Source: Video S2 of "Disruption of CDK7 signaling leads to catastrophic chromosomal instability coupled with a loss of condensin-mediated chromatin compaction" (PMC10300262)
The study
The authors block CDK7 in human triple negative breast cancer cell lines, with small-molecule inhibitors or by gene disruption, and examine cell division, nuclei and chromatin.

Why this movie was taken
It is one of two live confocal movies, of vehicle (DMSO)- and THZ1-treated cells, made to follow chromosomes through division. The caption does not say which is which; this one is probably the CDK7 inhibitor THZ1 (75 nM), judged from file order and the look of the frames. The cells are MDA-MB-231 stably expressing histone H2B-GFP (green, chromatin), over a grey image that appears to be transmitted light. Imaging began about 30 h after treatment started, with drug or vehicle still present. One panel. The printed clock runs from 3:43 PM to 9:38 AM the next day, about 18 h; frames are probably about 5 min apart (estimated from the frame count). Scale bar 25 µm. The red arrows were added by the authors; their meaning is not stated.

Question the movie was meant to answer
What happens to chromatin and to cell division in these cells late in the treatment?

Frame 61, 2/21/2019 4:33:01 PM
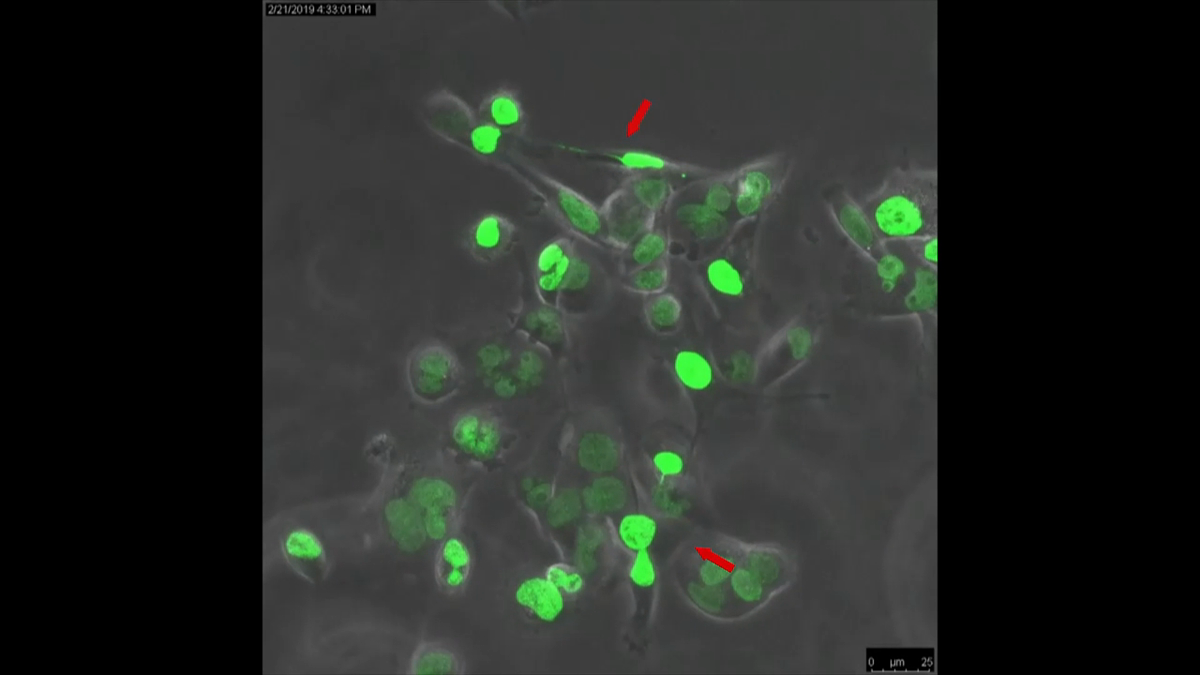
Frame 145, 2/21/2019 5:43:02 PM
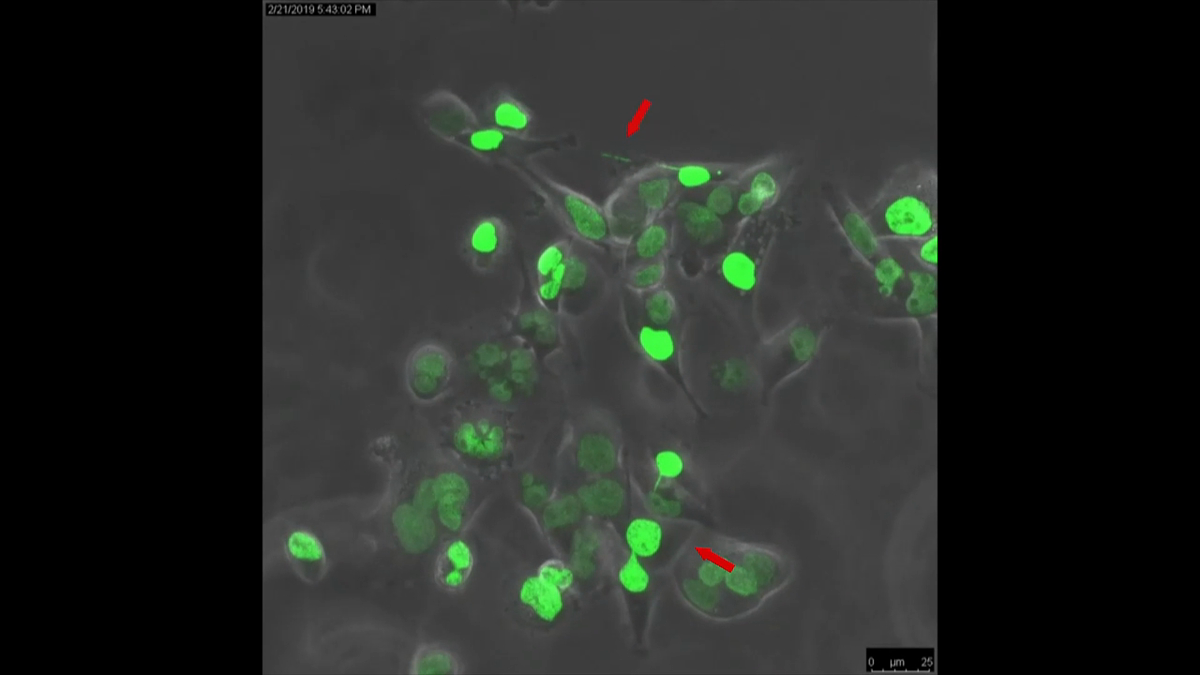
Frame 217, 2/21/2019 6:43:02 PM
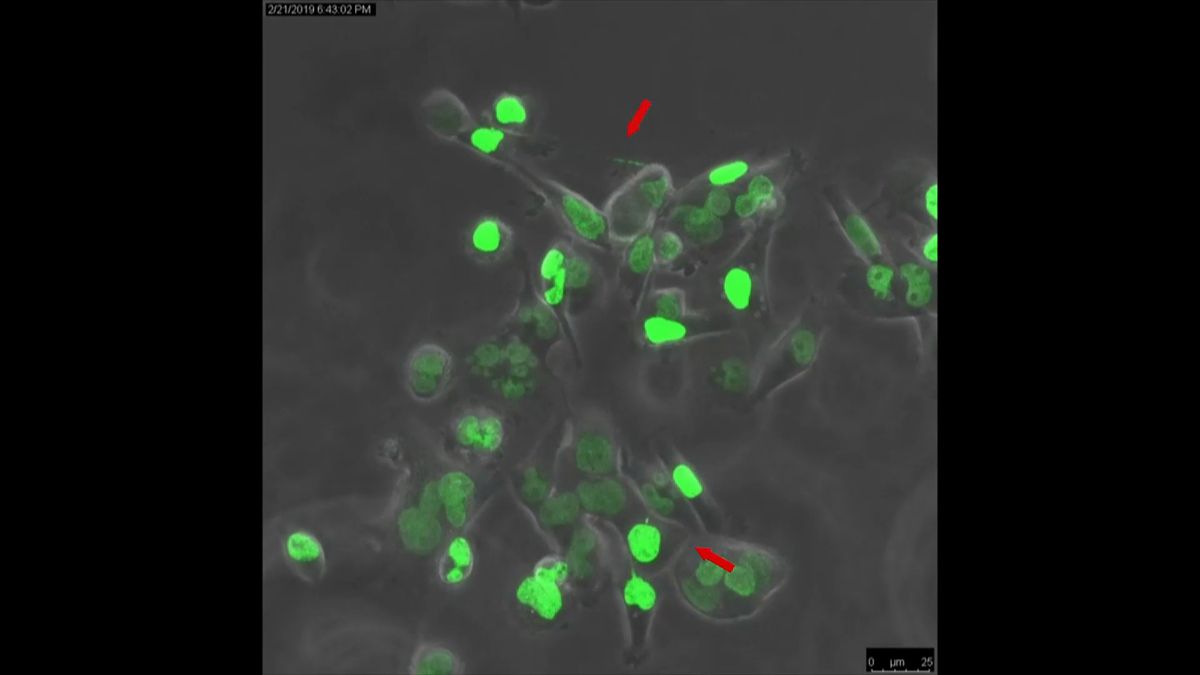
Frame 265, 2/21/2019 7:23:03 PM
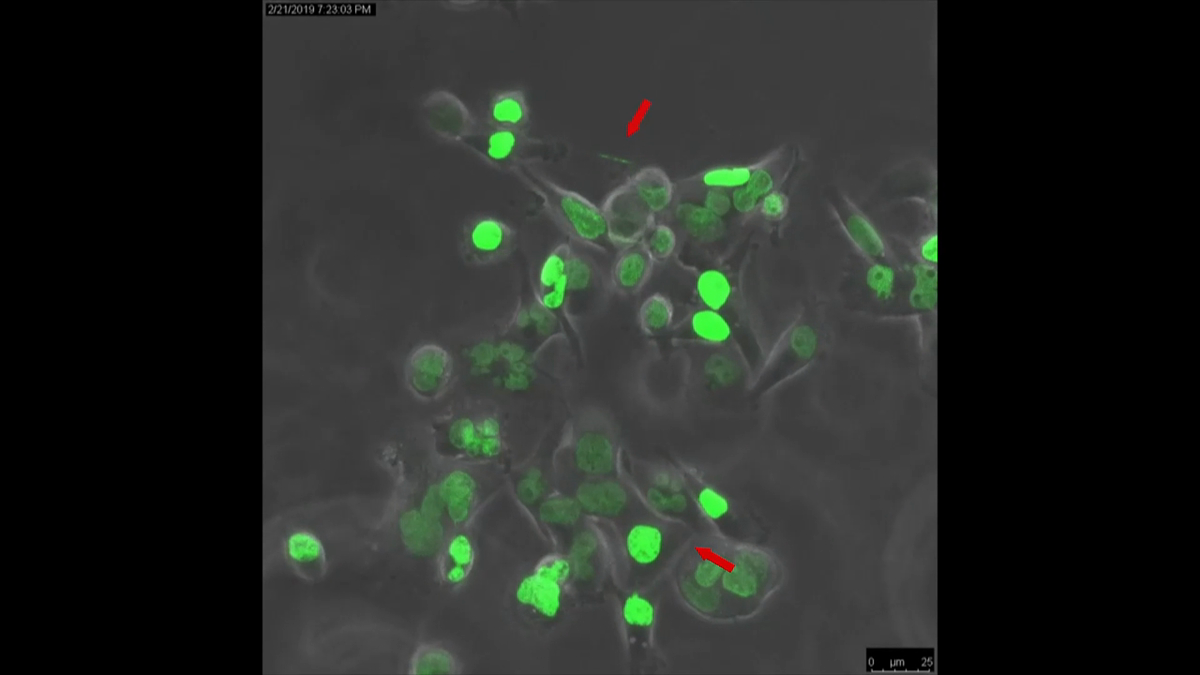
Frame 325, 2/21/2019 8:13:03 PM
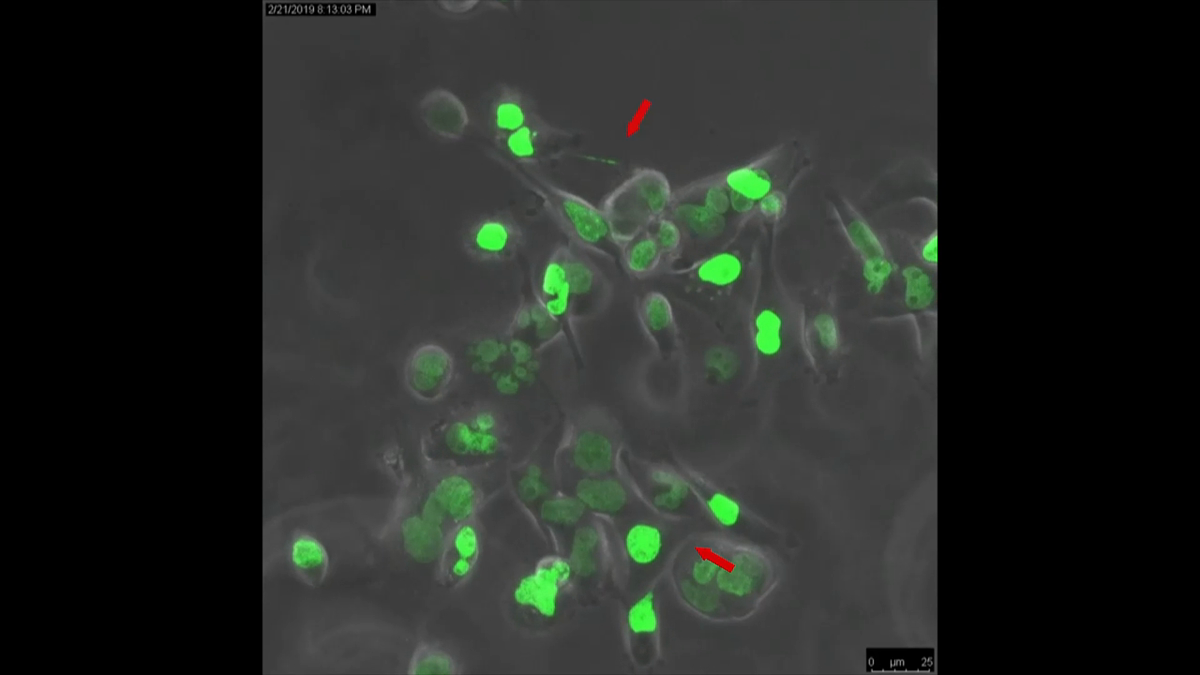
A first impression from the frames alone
The late 'budded' speck of the departing sister may be a micronucleus present from the start. Frames: a small H2B speck travels just ahead of this nucleus from about frame 37 to 185 and is then lost from view. Specks or small lobes reappear at the nucleus identified as the same one around frames 664-701, 751 and 774-847, and a speck stands clear again from about frame 1236 to the end. Inference: one micronucleus that repeatedly passes over or under a saturated nucleus explains these sightings as simply as repeated interphase budding. This challenges the earlier note that the 8:48 AM speck was newly shed, and places its origin in the faulty division.

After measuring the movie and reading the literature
Late chromatin speck is probably not the early one
In one treated cancer cell nucleus, a tiny chromatin speck seen at the start of the movie is about four times dimmer, at the median, than the speck beside it at the end, which emerges as a knob on a stalk, so a single hidden early fragment is a poor explanation.

Limits first: this is one nucleus in one movie, in one optical plane with a saturated display. The deciding tests (unsaturated z-stacks, a lamin marker, both specks in view together) cannot be run, and no full count of specks was made in either movie.

When sister nuclei stay joined by a chromatin bridge, fragments can be left as micronuclei. The first reader proposed that the speck at the end is a fragment present from the start and hidden at times by the bright nucleus.

The early speck is real. It lies ahead of the nucleus from frame 1 until they touch at 199, and is then lost. I followed the nucleus by eye through the cluster at 5-10 min steps without a break.

The late speck differs. Median flux is 920 early (21 measurements) and 3779 late (17), about fourfold, with the late one near the display limit. The ranges do not overlap, but their nearest values are only 1.7-fold apart, and the late values were chosen partly by brightness. Gain drift is not the cause. Several granules coexist at 757-835; the smallest middle sighting is close to the early speck in size, so one of these could be the original. In 3 episodes a knob, neck or stalk precedes or accompanies the speck, and once the knob clearly returns to the nucleus, at 991-1015.

One other cell offers a comparison: its speck comes and goes, and its flux is about 907 and 753 in two spells of six measurements, with extremes 1.9-fold apart. Hiding is therefore possible here, but in that cell it did not bring a fourfold change.

The reader is right that the 8:48 AM speck was not newly shed. It was on a stalk about two hours earlier, and a similar stalked knob is seen about four hours earlier. A larger body made at the division and kept tethered also remains possible, which would preserve the reader's idea of origin. A chromatin tail at 577-607 suggests a bridge leftover or stretched nucleus as the source; this is inference.

The probable control showed nothing similar in the regions inspected, which does not establish a drug effect. The paper attributes micronuclei to resolved bridges and follows no speck. Buds from bridges, in interphase and on stalks are already described, so this is one more case of a known kind.

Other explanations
The 75% divides into about 40 points for buds formed in interphase and 35 for a larger body made at the faulty division, tethered and mostly hidden; I cannot separate these. The second keeps the reader's idea that the origin is the division, but with a different body.
1. One micronucleus from the start, hidden by the nucleus (first reader): about 12%. For: lost on contact; hiding occurs in the upper-left cell; smallest middle sighting is near its size. Against: flux of the late body, several bodies at once, stalk pictures.
2. The early speck joined the nucleus, or grew or changed focus, and is part of the later bodies: about 10%. For: contact at 199 and a knob from 331. Against: nothing links them across about 6 h; it is not excluded.
3. Tracking mix-up or artefact: about 3%. Size and position keep the nucleus identifiable, and the signals last many time points.
Overlapping cause, not excluded: the nucleus is starting to break up in a dying cell; it remains motile and compact to the end.

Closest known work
Nearest, opened: PMC2851613, time-lapse of HeLa H2B-GFP under replication stress: micronuclei from bridges or lagging chromatids, buds from bridges or by protrusion long after mitosis (147 of 344 buds), and occasional conversion of buds to micronuclei. Same: reporter, bridge, bud, interphase. What is left as new: one case in MDA-MB-231 under probable THZ1, with one return of a stalked knob to the nucleus; I cannot say from the passages read that such return is unreported.
Opened: PMC3206950: interphase budding on a thin chromatin stalk through a lamina break, coupled to membrane blebs. Different: cells with double minutes, lamin imaged.
Abstract only: PMC7502055, fates of micronuclei including persistence and rejoining in mitosis; PMC11446916, bridge resolution and micronuclei in prostate cancer cells.

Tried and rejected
A green-minus-red threshold missed visible specks because colour is blurred in the video; replaced by the green channel. That detector also picks up cell edges and dim nuclei, so late values were filtered and checked by eye; the filter is a stated bias. Automatic nuclear area was too noisy near neighbours to prove identity. Gain drift rejected. Upper-left detections at 343-415 may be bridge fragments and were not used. Not done: a count of specks and buds over all nuclei in both movies; the 40-call allowance is used up.

